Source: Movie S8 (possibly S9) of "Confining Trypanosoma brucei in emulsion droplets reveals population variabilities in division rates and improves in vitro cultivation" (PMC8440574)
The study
The authors encapsulate bloodstream-form T. b. brucei (strain 427 90-13) in water-in-oil droplets of 0.2, 0.5 or 2 nL, at an average of 0.175 cells per drop, and follow survival and division in each drop size.

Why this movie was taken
It belongs to a series filmed at 0, 24 and 48 h of incubation for each drop size. It probably shows 2 nL drops at 24 h (S8) or 48 h (S9); neither size nor time is printed. Label-free transmitted-light view, x10 objective, single panel. The large circles are drops of culture medium in fluorinated oil, held as a monolayer in a sealed chamber 60 µm deep. Incubation was at 37 °C. The authors scored a cell as dead if it did not move for 2–3 min; dead cells appear as faint debris. Frame interval and scale are not given.

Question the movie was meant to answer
Which drops contain trypanosomes at this time, how many, and do they move?

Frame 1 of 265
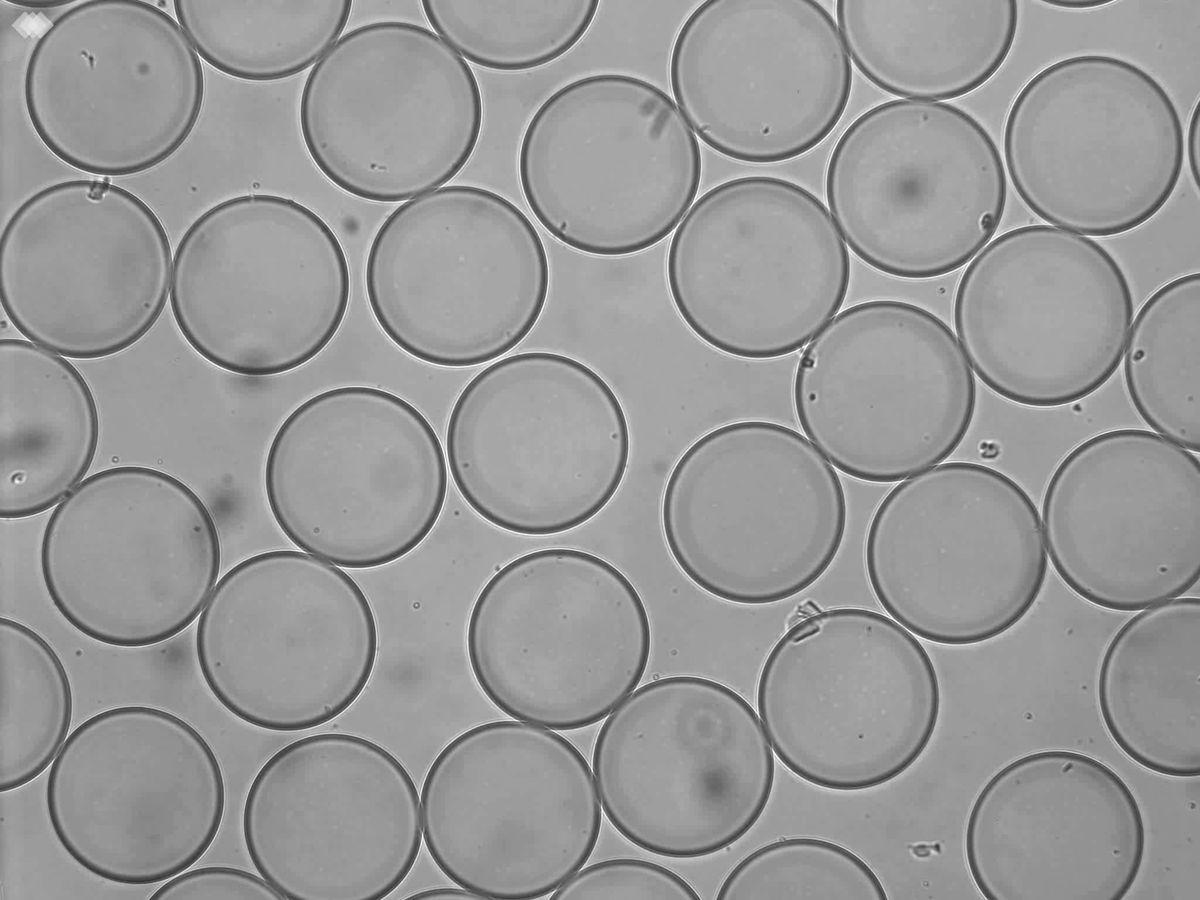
The system is single bloodstream-form *Trypanosoma brucei* cells sealed in nanolitre drops of medium, each drop a closed world of glucose, waste and neighbours. The parasite is a slender cell about 20 µm long, driven by one flagellum attached along its body. The flagellum normally beats from tip to base, pulling the cell flagellum-first and twisting its body; this form fuels itself mainly by glycolysis. These drops have the size expected for 2 nL, so one cell already equals about 5 × 10⁵ per mL.

Most drops look empty and none holds a crowd, as random loading at 0.175 cells per drop should leave about 84% without a founder. Two companion movies of the study show these same drops, recognisable by their arrangement and debris, and there four of them hold roughly 7–16 cells each. This sparse field is therefore probably the start of incubation, with founders before they divide, rather than 24 or 48 h.

The clearest candidates are a kinked body in the upper-left drop, about 25 µm long at this scale, and one near the lower rim of the neighbouring drop. Shorter bodies in a few other drops could be founders seen end-on or curled. The rod at the upper rim of the lower-right drop is still there in the companion movies, so it is probably debris. Viability needs movement, which one frame cannot show.

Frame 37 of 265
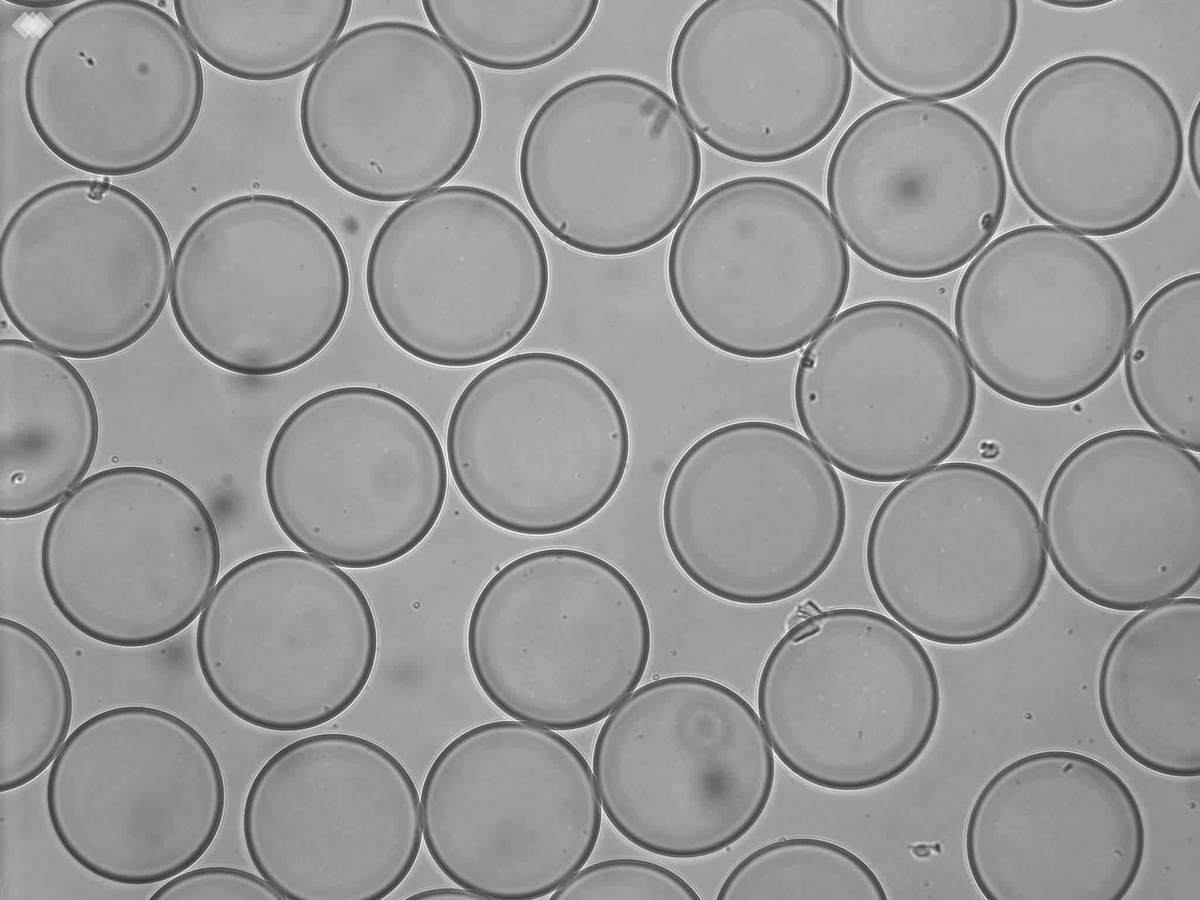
Several founders are probably alive, because candidate bodies change shape and orientation while debris keeps still. In the upper-left drop, the kinked body becomes a slanted pair of dark segments. In the neighbouring drop, the body near the lower rim turns from nearly flat to steeply tilted. Short bodies elsewhere also re-form: one near the lower rim of a drop in the upper right half turns upright, one low in the right-hand side of the lower-right drop lengthens into a curved form, and one in the drop beside the cluster of crystals elongates. Particles in the oil and fixed specks inside drops barely change, so focus change or drift is a poor explanation; flagellar beating that bends and rolls the cell fits better, though the shortest bodies could be tumbling debris.

The two clearest cells travel little. In mouse blood, trypanosomes that tumble stay within about one body length for many seconds [PMC4752354], so staying put is not in itself weakness. The paired segments might be one bent cell or two.

The rod at the upper rim of the lower-right drop does not move, as expected of debris. No division is visible.

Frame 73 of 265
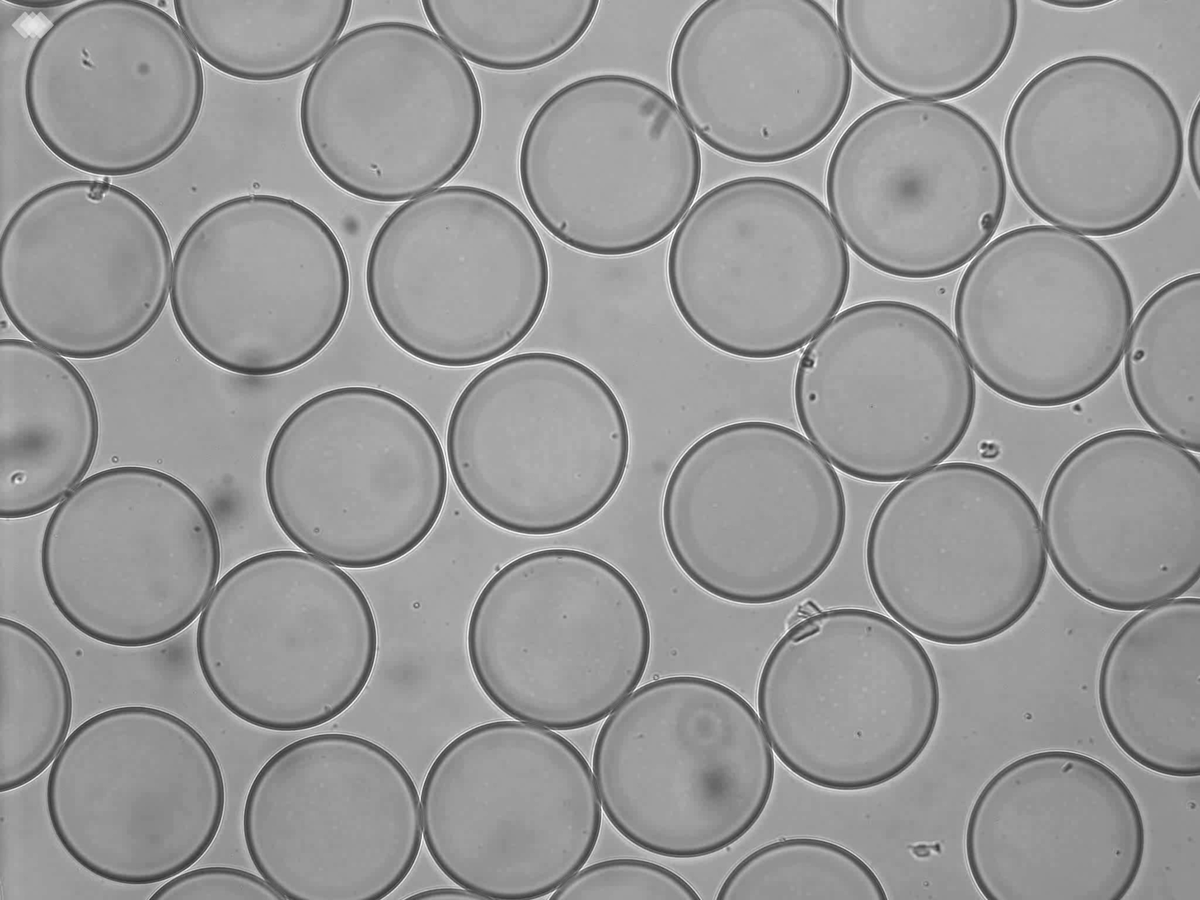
The two clearest trypanosomes keep flexing in place, which strengthens the case that they are alive. In the upper-left drop, the slanted pair of segments becomes a more upright, zigzag body. In the neighbouring drop, the steep body near the lower rim becomes shorter and bent, as if the cell had rolled or tipped in depth. Each passes through intermediate shapes over several frames, so the movie resolves the bending rather than catching unrelated moments of a fast beat. A beating flagellum that bends and rotates the cell without sustained forward swimming explains this; tumbling, adhesion at the drop surface or incomplete cytokinesis could each hold it there.

The third cell, near the lower rim of a drop in the upper right half, lengthens and turns, so it is probably alive too. In the drop between it and the first two, a small body embedded in the dark rim has crept a few micrometres along the inner edge since the start, while a particle beside it stays fixed. That is slow progress along the interface, probably by a cell pressed against it, although surface flow could carry a particle. The rod in the lower-right drop and the particles at other rims remain still. No cell visibly divides.

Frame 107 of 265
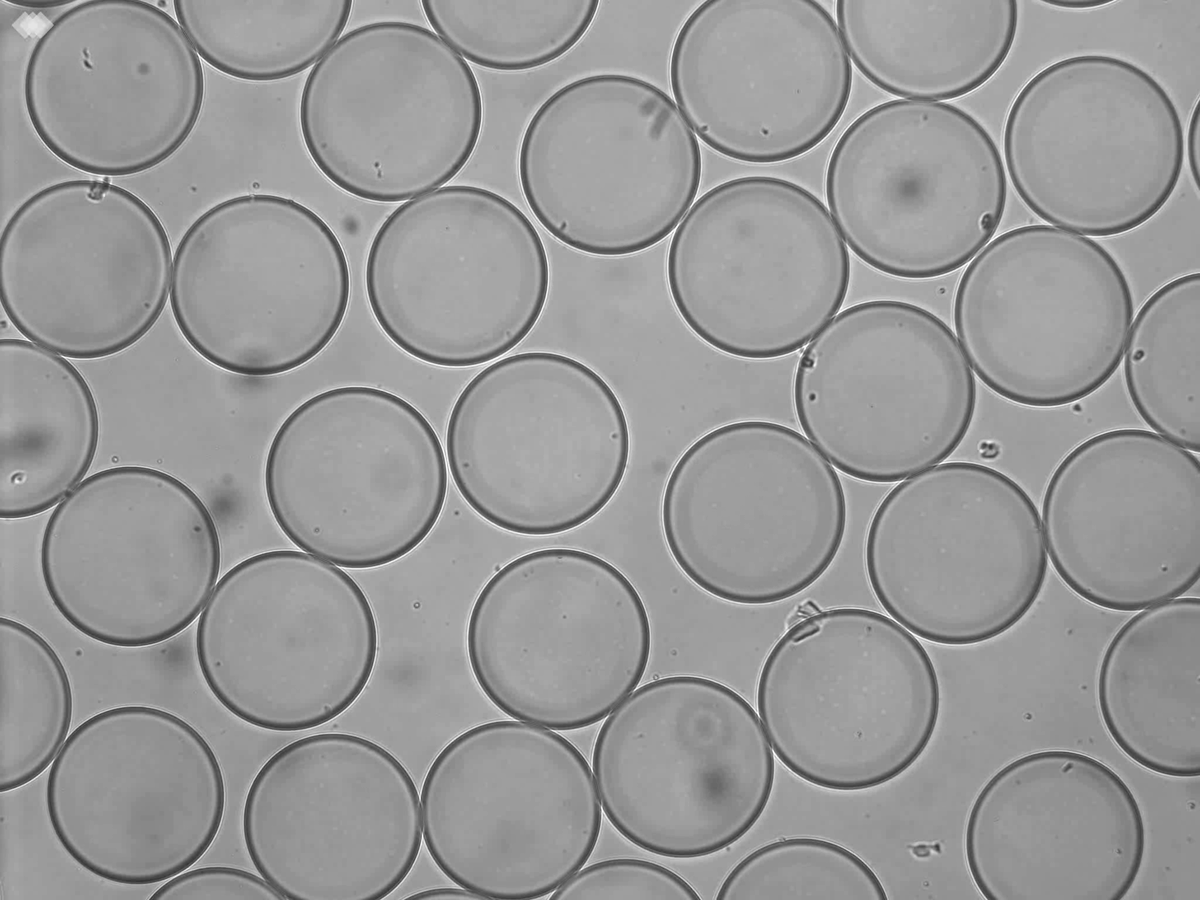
The trypanosomes keep moving in place, so their flagella are probably still powered, although the two clearest cells make no headway. The upper-left body stays a zigzag with altered bends, while the body near the lower rim of the neighbouring drop becomes more upright and broken in outline, as if bending or rolling through focus. The third cell, in the upper right half, becomes compact again, and the short moving body in the lower-right drop changes outline beside a rod that stays still. The body in the rim of the drop between them creeps a little further along the edge.

The low cell number is informative. Bloodstream forms in culture typically double in about 6–8 h, so a dividing founder should leave roughly 8–16 descendants by 24 h. That is close to the number these same drops hold in the companion movies, so one or two bodies per drop here most simply means that division has not yet begun. Loss of a crowd by 48 h is a poor alternative, because no comparable number of dead bodies is left behind. No division is visible.

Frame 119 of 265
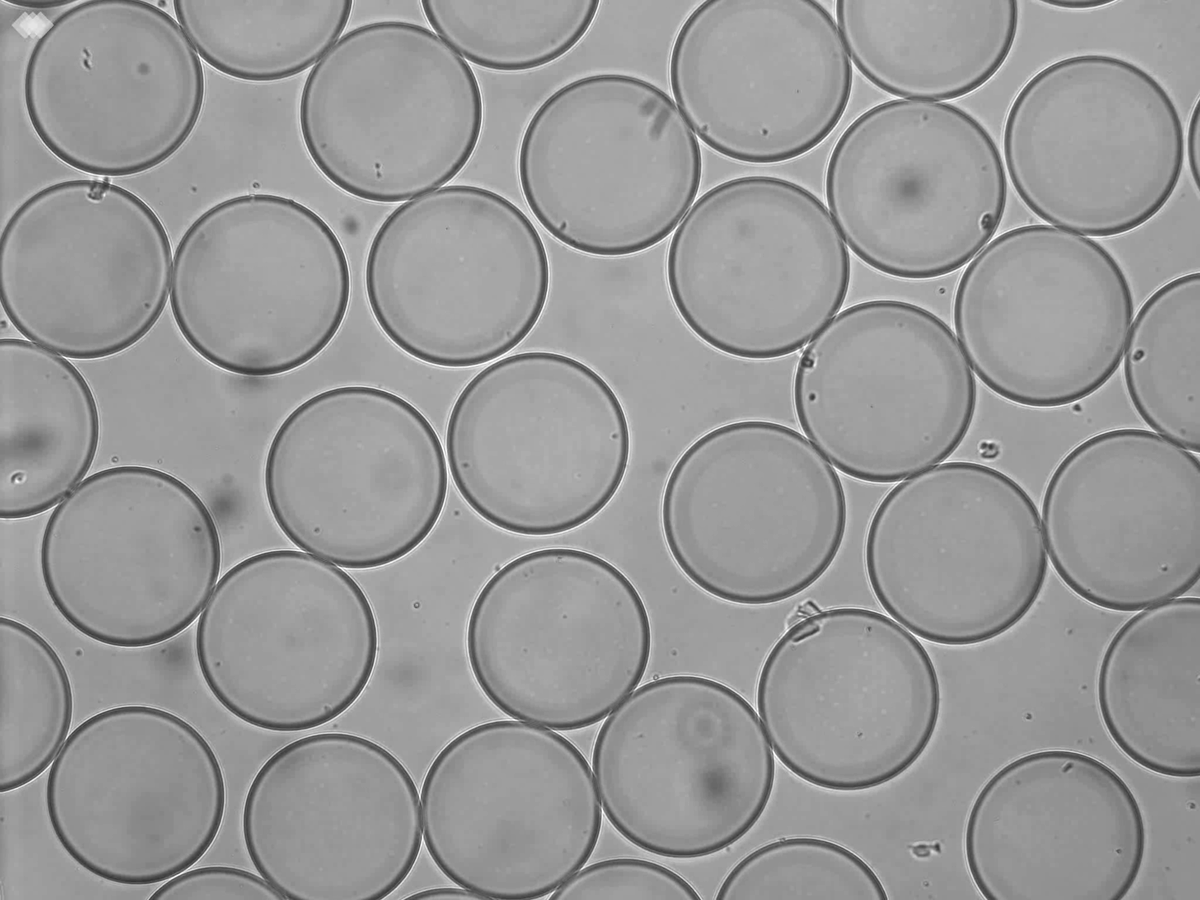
The two clearest trypanosomes stay in place but keep working their bodies, even over this short interval. The upper-left body keeps its zigzag with a shift in its bends. In the neighbouring drop, the lower segment of the cell swings to one side and back and ends more compact, passing through a curved form on the way, which a loosely held dead cell would not readily do. Comparing the two end points alone would hide this. The movement runs smoothly over several frames, as expected of a slow bend or of the roll of a twisted cell.

The third cell, in the upper right half, changes too little to judge here, which says nothing about death over so few frames. The rod in the lower-right drop and the rim particles stay still. Focus begins to shift slightly across the field, so small changes of darkness alone should not be read as movement. No drop gains a cell and no division is visible, as expected if this interval is short compared with a cell cycle of several hours.

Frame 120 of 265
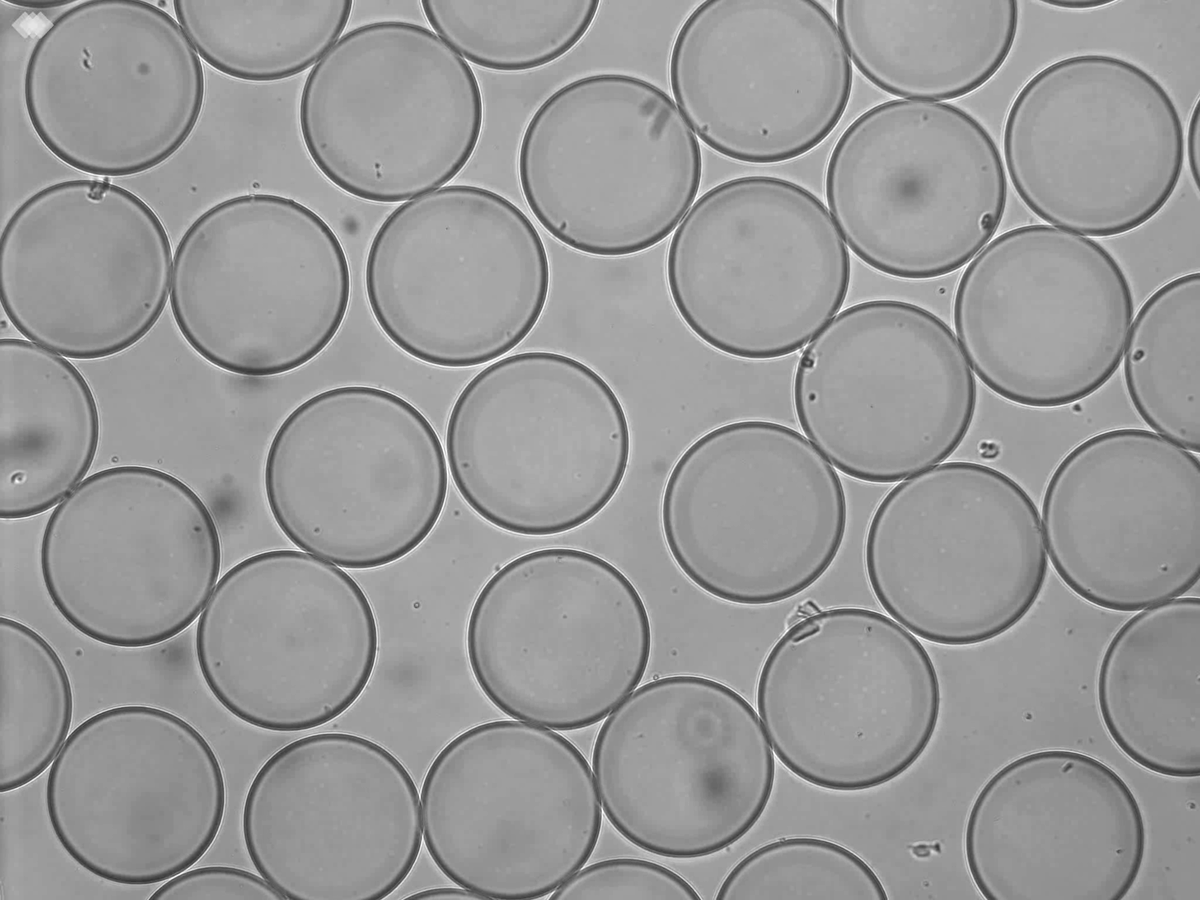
The trypanosomes change only slightly over this single-frame step, and the upper-left cell does move: its outline alters while the rod in the lower-right drop is essentially unchanged. Its neighbour, near the lower rim, keeps the same tilt and bends. No cell divides or appears in another drop.

Such a small step does not argue for death, which the authors scored only after 2–3 min without movement. In other work, a vigorous bloodstream-form flagellum beats many times per second. Here a change of shape takes several frames to build, so either the frames are closely spaced or the bending seen is slower than a full beat, for example the rolling of the whole cell. Without the frame interval, I cannot tell which.

The stillness of fixed debris shows how little imaging alone adds here, so the larger reorientations in both bodies remain good evidence of flagellar movement.

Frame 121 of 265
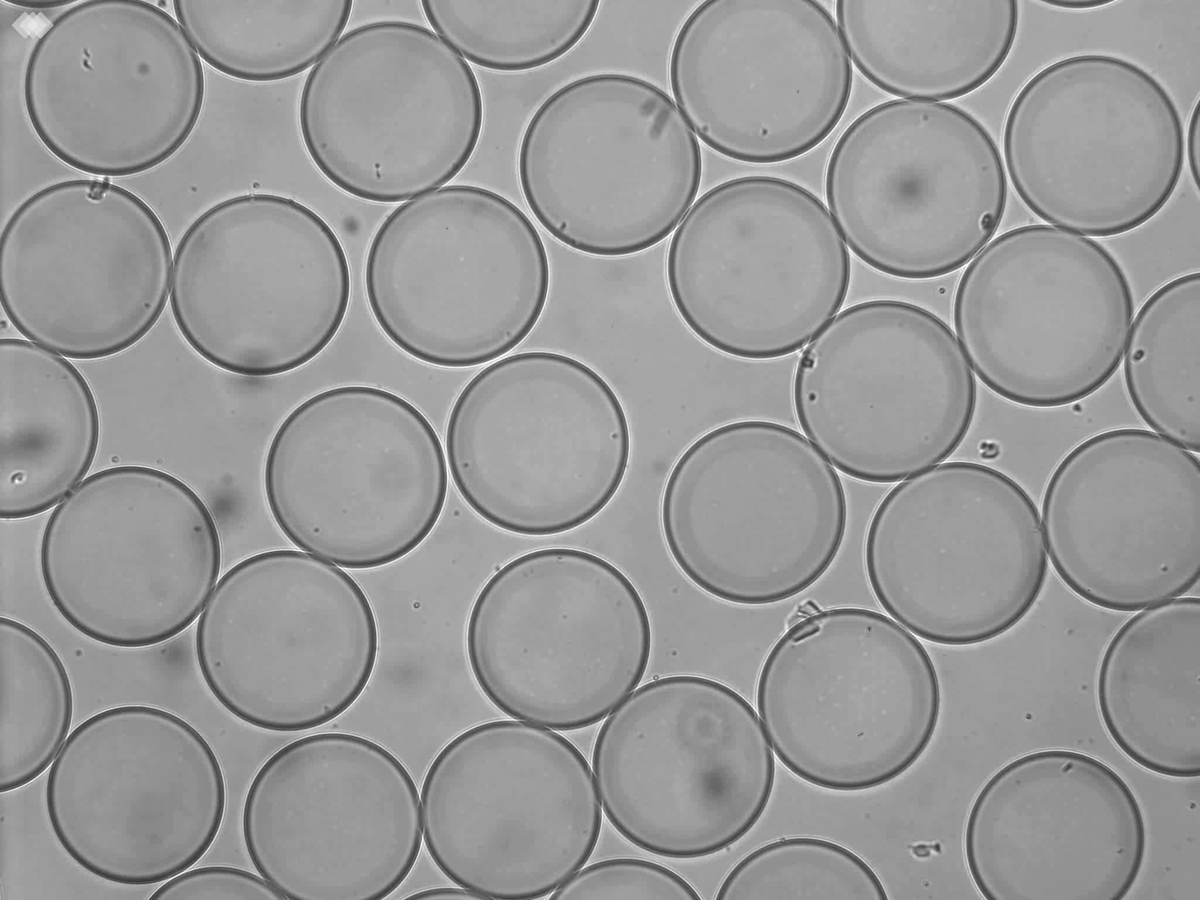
The trypanosomes change little over this single-frame step, as a bend that builds over several frames would predict. In the neighbouring drop, the lower segment of the cell straightens from a wedge into a slim rod; the upper-left cell keeps its zigzag. The whole picture is re-encoded at this frame, so smaller differences cannot be read as movement, or its absence as weakness. No cell divides.

The drops in the left-centre of the field hold only small, round, stationary specks. A 2 nL drop flattened in the 60 µm chamber is a little over 200 µm across, so a trypanosome should span about a tenth of its width. The upper-left body spans about 12%, while the specks are much shorter and still. The same drops stay without a crowd in the companion movies, so they probably received no founder, although a cell far out of focus could be missed.

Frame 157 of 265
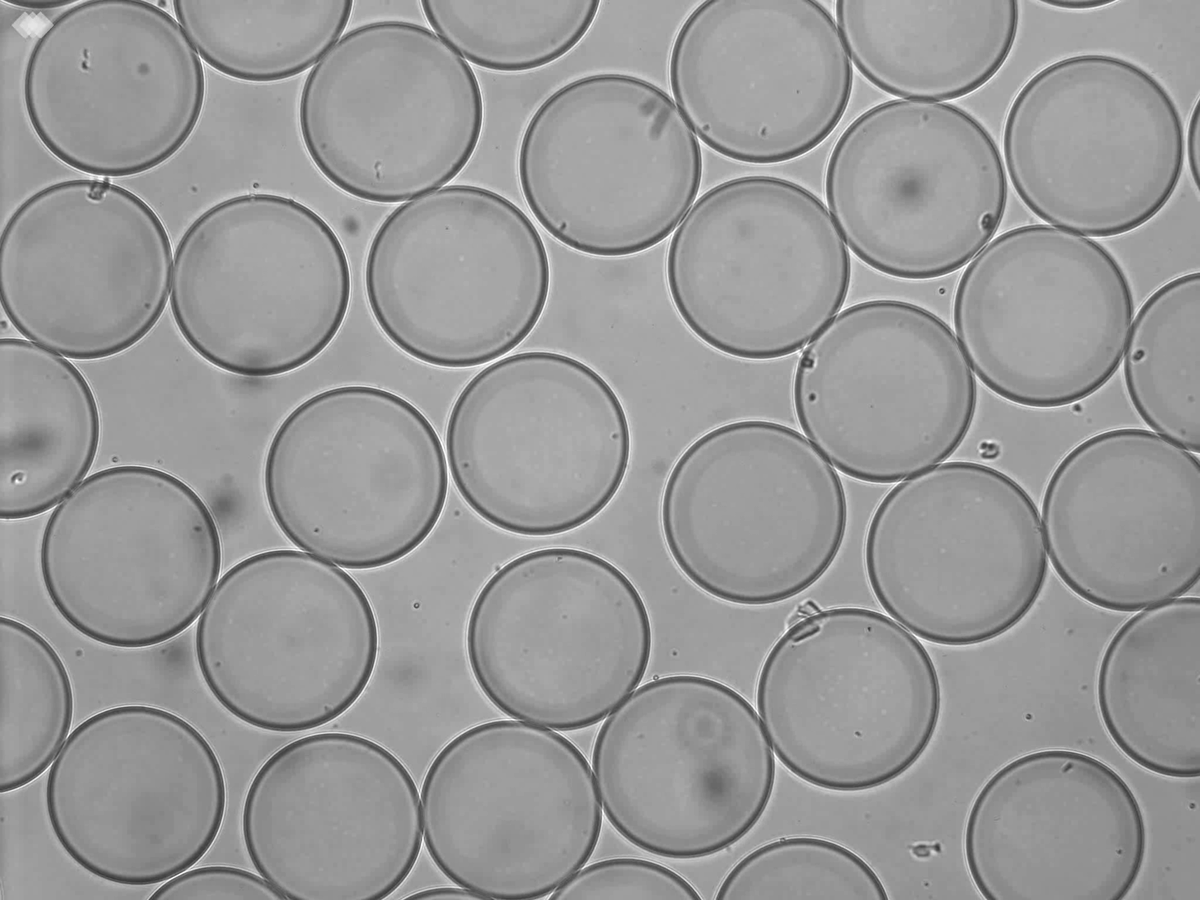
The two clearest trypanosomes are still reworking their body shape without going anywhere, so flagellar activity continues. In the upper-left drop, the zigzag body tightens into an upright, hooked shape. In the neighbouring drop, the dark upper end of the body near the lower rim opens into a pale curl, as if the cell had rolled or tilted; a small focus shift across the field probably contributes to its paleness but not to its new outline. There is no steady direction to the changes.

The differences build up gradually from frame to frame, so fast beats sampled at similar phases are not needed to explain them. Thermal motion is a weaker explanation: it should turn a 20 µm body only over minutes and would not readily change its bends.

The third cell, in the upper right half, stretches from a compact spot into a slanted, elongated body, and the short body in the drop beside the crystals also changes form. The body in the rim of the drop between creeps further along the edge. The rod in the lower-right drop stays still. No division is visible.

